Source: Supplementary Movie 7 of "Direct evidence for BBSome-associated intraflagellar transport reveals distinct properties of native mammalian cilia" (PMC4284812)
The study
The authors use adenovirus to express fluorescently tagged proteins in mouse olfactory sensory neurons and image the cilia live, in freshly dissected olfactory tissue, to examine ciliary organisation, intraflagellar transport (IFT) and cargo trafficking. Each neuron has a dendritic knob from which many cilia project.

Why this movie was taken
It belongs to the part on peripheral membrane Arl proteins. Neurons co-express BBS4:GFP (a component of the BBSome, the Bardet-Biedl syndrome protein complex) and Arl13b:mCherry (a ciliary membrane-associated protein, used elsewhere in the paper to show the cilia along their length). Labelled panels: left, BBS4:GFP (grey); middle, merge (BBS4 green, Arl13b red, overlap yellow); right, Arl13b:mCherry (grey). The tissue surface is viewed en face by TIRF microscopy at about 35 °C. The methods give 200 ms exposures and 5-10 Hz capture for TIRF series in general; the exact frame interval here is not stated. No clock is printed. A scale bar is drawn, but its length is not given for this movie.

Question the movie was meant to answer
How do BBS4 and Arl13b signals behave over time in these cilia, and how do the two relate to each other?

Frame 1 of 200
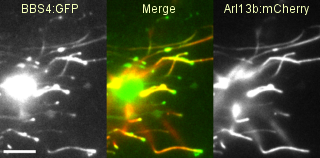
An olfactory sensory neuron has pushed its dendritic knob to the tissue surface, and the cilia radiating from it carry the odorant-detection machinery. Cilia make no protein of their own, so in ciliated cells generally, kinesin-2 motors carry IFT trains from the basal bodies to the tips and dynein-2 brings them back; the BBSome rides these trains as an adaptor for membrane cargo. Arl13b is a small GTPase held on the ciliary membrane by a lipid anchor. The experiment asks whether it travels with BBS4 or spreads separately through the membrane.

At this moment the knob holds a large BBS4 pool, saturating its signal, while Arl13b is comparatively weak at the knob centre and strong in the cilia and patches around it. That fits BBSomes stocked near the basal bodies and Arl13b concentrated in ciliary membrane. Along the shafts, Arl13b is nearly continuous, whereas BBS4 adds bright spots and caps several distal ends, probably particles in transit or gathered at tips for turnaround. A few BBS4 spots have little Arl13b beneath them, perhaps in cilia with little of the tagged GTPase. Some cilia fade where they leave the TIRF field, so not every visible end is a true tip. One frame cannot show which spots move.

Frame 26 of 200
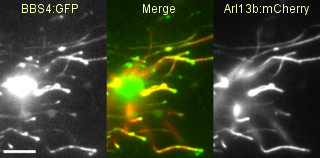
BBS4 is running along the cilia as discrete particles in both directions, the behaviour expected of BBSomes on IFT trains, and some of them carry Arl13b. In the lowest long cilium, two bright BBS4 spots leave the knob end near frames 5 and 12 and by now are close to the distal pool, so an outward trip over its visible length takes roughly 25 frames. They are what turn its even line into beads. Fainter BBS4 spots pass them going inward, and slight crests of Arl13b travel with these, while the rest of the Arl13b coat stays continuous.

In the upper cilium a BBS4 spot sets out toward the bright pool farther along, and a local Arl13b peak moves with it. In the side cilium that crosses the bent one, both proteins move together away from the capped arm, which is inward if the cap marks its tip. Arl13b is therefore partly train cargo and not only a broad membrane pool. Beyond the distal accumulation of the bent cilium, several BBS4 spots run outward.

Not all BBS4 is mobile: the distal caps and several isolated spots hold their places, so they look more like retained pools than particles in transit, though a cap could exchange BBSomes while looking constant. The saturated area at the knob shrinks by about a quarter while the background also dims, so bleaching is likelier than export.

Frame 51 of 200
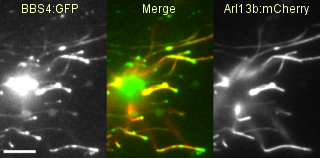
BBS4 traffic continues in both directions, and the inward particles are the ones most clearly accompanied by Arl13b. In the long cilium below the knob, one outward BBS4 spot reaches the distal pool, another is mid-shaft by now and a third has just entered, so the changing beads are successive trains passing. Against them, a BBS4 spot travels inward from about frame 32 to now, with an Arl13b crest along the same path. The brighter outward spots have no comparable Arl13b crest, which argues against spill-over between the two signals.

The bent cilium shows the same contrast. Beyond its distal accumulation, BBS4 and Arl13b come inward together from frame 25 to 36, then a BBS4 spot leaves outward from frame 37 without a clear Arl13b partner. On the knob side, a bright BBS4 particle moves outward through the bend, which helps explain why that stretch thins behind it. In the upper cilium, a BBS4 particle carrying Arl13b merges with the bright pool and another follows.

In a thin, Arl13b-poor cilium beside the knob, a BBS4 spot moves out and joins the tip spot by about frame 38; a later spot lies farther back and shifts toward the knob. Tips therefore receive BBSomes and probably return them while caps persist, which favours exchange over pure storage.

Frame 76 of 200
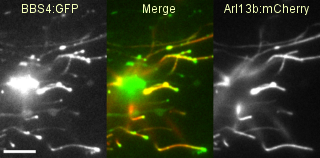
BBS4 leaves the bent cilium's distal accumulation as separate outward particles, the clearest trains so far. One moves out from about frame 54 to 63 and a brighter one from about frame 65 to 74, each crossing that stretch in roughly ten frames, probably drawn by kinesin-2. They can be followed step by step, so particles entering from the far end do not explain them. Arl13b shows no matching outward peak there. Because an Arl13b-positive shaft continues past it, this accumulation may be a mid-shaft pool, or the tip of one cilium lying over another.

In the long cilium below the knob, two outward BBS4 spots reach the distal pool near frames 61 and 73, and no bright one enters behind them, so its shaft now looks more even. The pool changes little as they arrive, which is consistent with matched departures. An inward BBS4 spot crosses the shaft over the same frames, with Arl13b moving along it.

The crossing side cilium carries a series of BBS4 spots from its uncapped arm toward the crossing, while faint Arl13b crests move the opposite way with weaker BBS4. In the upper cilium, BBS4 and Arl13b again travel together into the bright pool. Arl13b therefore joins some trains and not others.

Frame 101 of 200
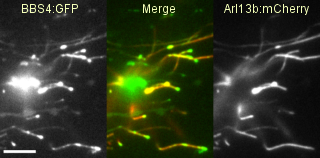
BBS4 and Arl13b travel together inward through the side cilium that crosses the bent one. A BBS4 spot leaves the capped arm near frame 88 and reaches the crossing by now, and an Arl13b peak moves with it. If the cap is the tip, this is retrograde IFT, probably on dynein-2, carrying part of the ciliary Arl13b. A second inward pair passes down the uncapped arm between about frames 77 and 89, with Arl13b visible as a moving swelling of the shaft. In the opposite direction, a brighter BBS4 spot runs from the uncapped arm through the crossing to the cap, with much less Arl13b for its brightness.

In the long cilium below the knob, the brightest BBS4 particle yet enters near frame 77 and is now past the crest, still moving outward. Almost no Arl13b goes with it. The mid-shaft spot seen here is thus a passing train, not a particle held at one site. A fainter particle is now starting inward with Arl13b.

In a shorter cilium nearby, a mid-shaft BBS4 bead weakens while the tip cap stays. Elsewhere too, caps outlast shaft particles, as expected if arrivals and departures roughly balance.

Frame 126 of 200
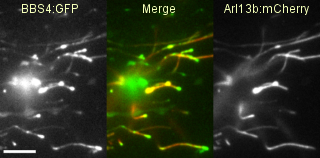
Trains now pass each other on the knob-side stretch of the bent cilium, where BBS4 had earlier thinned. One BBS4 spot comes inward past the bend from about frame 98 to 114, with Arl13b along its path; from about frame 114 others move slowly outward, with less Arl13b. The beads thus come from both directions. Movement looks slow here, perhaps because the shaft slopes out of the imaging plane.

The same exchange is under way elsewhere. In the long cilium below the knob, the bright outward particle merges with the distal pool near frame 110, and two inward BBS4 particles cross the shaft in succession, each with a matching Arl13b crest, while new outward particles carry little. In the side cilium, BBS4 and Arl13b complete the inward run from the crossing down the uncapped arm, passing an outward BBS4 spot without obvious Arl13b. In the upper cilium, both proteins move together toward the bright pool. In the shorter cilium, a BBS4 spot moves outward to the proximal bend.

Most distal caps persist, but the tip spot of the thin, Arl13b-poor cilium beside the knob has lost most of its signal, more than its neighbours. Its shaft fades too, so it may be leaving the TIRF field. The knob's BBS4 pool dims gradually, revealing brighter subregions, probably through bleaching or defocus.

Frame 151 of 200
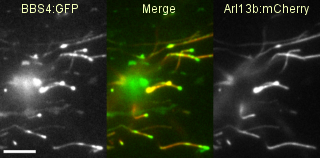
BBS4 moves both ways through the thick, Arl13b-rich cilium beside the knob. A BBS4 spot on its knob-side stretch moves into the mid-shaft swelling by about frame 137. Meanwhile BBS4 extends from the tip cap toward the swelling; then the swelling stretches outward, and by about frame 145 the signal has joined the cap, leaving the segment thin again. Arl13b stays steady, so focus is an unlikely cause, though its near-saturated signal here could hide moving cargo. The run through the swelling is probably an outward train, but identity is lost inside it.

In the long cilium below the knob, outward BBS4 particles reach the distal pool and another is now near the crest, still moving. Inward particles there again have matching Arl13b crests. Beyond the bent cilium's distal accumulation, a BBS4 spot is moving outward with no clear Arl13b partner.

In the crossing side cilium, the earlier inward run of both proteins ends on the uncapped arm, then a BBS4 spot moves outward there without visible Arl13b. Past the bright pool in the upper cilium, two BBS4 spots run outward without Arl13b, although on the knob side of that pool the two proteins still travel together. What each train carries thus differs even along one visible filament.

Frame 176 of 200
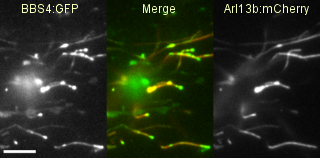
BBS4 leaves for and returns from the tips at once, and Arl13b again favours the returning trains. In the lowest long cilium, a bright BBS4 spot enters at the knob end near frame 167 and moves steadily outward, with no Arl13b crest. Coming the other way, BBS4 particles leave the distal pool from about frame 150, slowly at first, and Arl13b moves with them. In the bent cilium, a bright BBS4 segment emerges just past the distal accumulation near frame 170 and is moving out, also without Arl13b.

In the thick cilium beside the knob, the tip cap first extends toward the knob, and a separate BBS4 spot now sits just behind it. The signal advances inward from the cap, so a train leaving the tip, probably on dynein-2, is the best reading. The cap's overall brightness hardly changes, which suggests that it exchanges BBSomes rather than simply storing them.

The crossing side cilium has BBS4 beads near its cap, and on its opposite arm BBS4 and Arl13b move inward together from about frame 165. In the upper cilium, both proteins have reached the bright pool from the knob side, while BBS4 spots beyond the pool run outward without visible Arl13b.

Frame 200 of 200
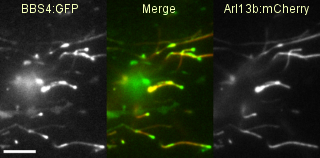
BBS4 and Arl13b leave together along the knob side of the upper cilium. A bright BBS4 spot has appeared there in the last ten frames and is shifting toward the pool farther along, with a clear Arl13b peak moving at the same pace. If the knob side is the base, this is outward, kinesin-2-driven transport of both proteins.

In the lowest long cilium, the outward BBS4 spot crosses the whole shaft and reaches the distal pool near frame 197, taking about 30 frames, without an Arl13b crest. A BBS4 particle going inward from about frame 182 has one of the clearest Arl13b peaks seen there. The proximal stretch ends bright with BBS4.

In the thick cilium beside the knob, the BBS4 spot behind the tip moves some way toward the swelling before blending into the shaft, supporting a departure from the tip. Two further BBS4 spots run outward along its knob-side stretch into the swelling, which broadens. Most other caps persist. The thin cilium's tip spot has almost vanished along with its shaft.

Over the movie, BBS4 combines bidirectional trains with lasting pools. Most Arl13b remains a broad coat, but a small fraction travels with selected BBS4 particles. Whether the coat diffuses would need photobleaching recovery or single-molecule tracking.

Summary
Olfactory cilia depend on protein delivered from the knob. In ciliated cells generally, kinesin-2 drives IFT trains outward and dynein-2 returns them, with BBSomes aboard as membrane-cargo adaptors. Arl13b is instead lipid-anchored to the ciliary membrane. No clock is printed, so times are frame numbers.

From frame 1, BBS4 formed a large knob pool, shaft spots and distal caps, while Arl13b filled the shafts almost continuously. Throughout the movie, BBS4 particles moved both ways and could be followed from frame to frame. In the lowest long cilium, outward particles entered near frames 5, 12, 25, 35, 45, 77, 110, 136 and 167 and took roughly 25-35 frames to reach the distal pool, while fainter ones came inward. A small part of Arl13b moved with some of them: with inward BBS4 in the lowest and crossing side cilia, and with BBS4 approaching the bright pool in the upper cilium. Most caps persisted, but the tip spot of a thin cilium beside the knob was nearly lost, perhaps as that cilium left the TIRF field. Both signals dimmed, probably through bleaching and some defocus, as the tissue drifted. The cilia showed no obvious growth.

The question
The movie shows that BBS4 is carried along these cilia in both directions, and that Arl13b is mostly a broad coat with a minor co-travelling fraction. In the lowest cilium, the inward-moving part of Arl13b is only about 5% of its shaft signal, so it is easily missed in widely spaced frames. It still matches inward BBS4 closely (correlation about 0.8, against about 0.1 when the two are shifted in time). Outward BBS4 there is brighter but brings about one-eighth as much Arl13b for its brightness, so signal spill-over cannot explain the match. The clearest co-movement runs inward through the crossing side cilium from frame 88 to 128, inward through the lowest cilium at frames 99-126 and 182-197, and toward the pool in the upper cilium at frames 5-35, 97-128 and 193-200. IFT is the likely carrier: in another movie of this study, BBS4 and IFT88 move together. Worm ARL-13 also shows IFT-like movement, and human ARL13B associates with IFT-B (PMC3854969). Absolute speed cannot be given without the frame interval and scale. The movie cannot show whether the Arl13b coat diffuses.

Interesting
First, Arl13b favours certain trains. In the lowest and side cilia it goes mainly with inward BBS4, yet in the upper cilium it travels with BBS4 moving away from the knob. Returning trains may pick up Arl13b at the tip for removal, as BBSomes do with some cargoes in algae (PMC7963478), or outward cargo may simply be hidden by the bright coat. My confidence is high in the asymmetry and low in its cause. Three-colour imaging with an IFT protein, repeated after bleaching the Arl13b coat and in cells lacking a functional BBSome, would test whether BBSomes load it.

Second, most BBS4 caps stay bright while particles arrive and leave, notably in the lowest and thick cilia. They probably exchange BBSomes at turnaround, although saturation hides small changes. Bleaching single caps and measuring recovery would separate exchange from storage, and a tip marker would confirm the location.

Third, some BBS4 spots have little Arl13b beneath them, including several near the knob. They may mark cilia with little tagged Arl13b, membrane domains that exclude it, or structures outside cilia. My confidence in the cause is low. Acetylated-tubulin staining, an independent membrane marker and endogenous Arl13b labelling would distinguish these.

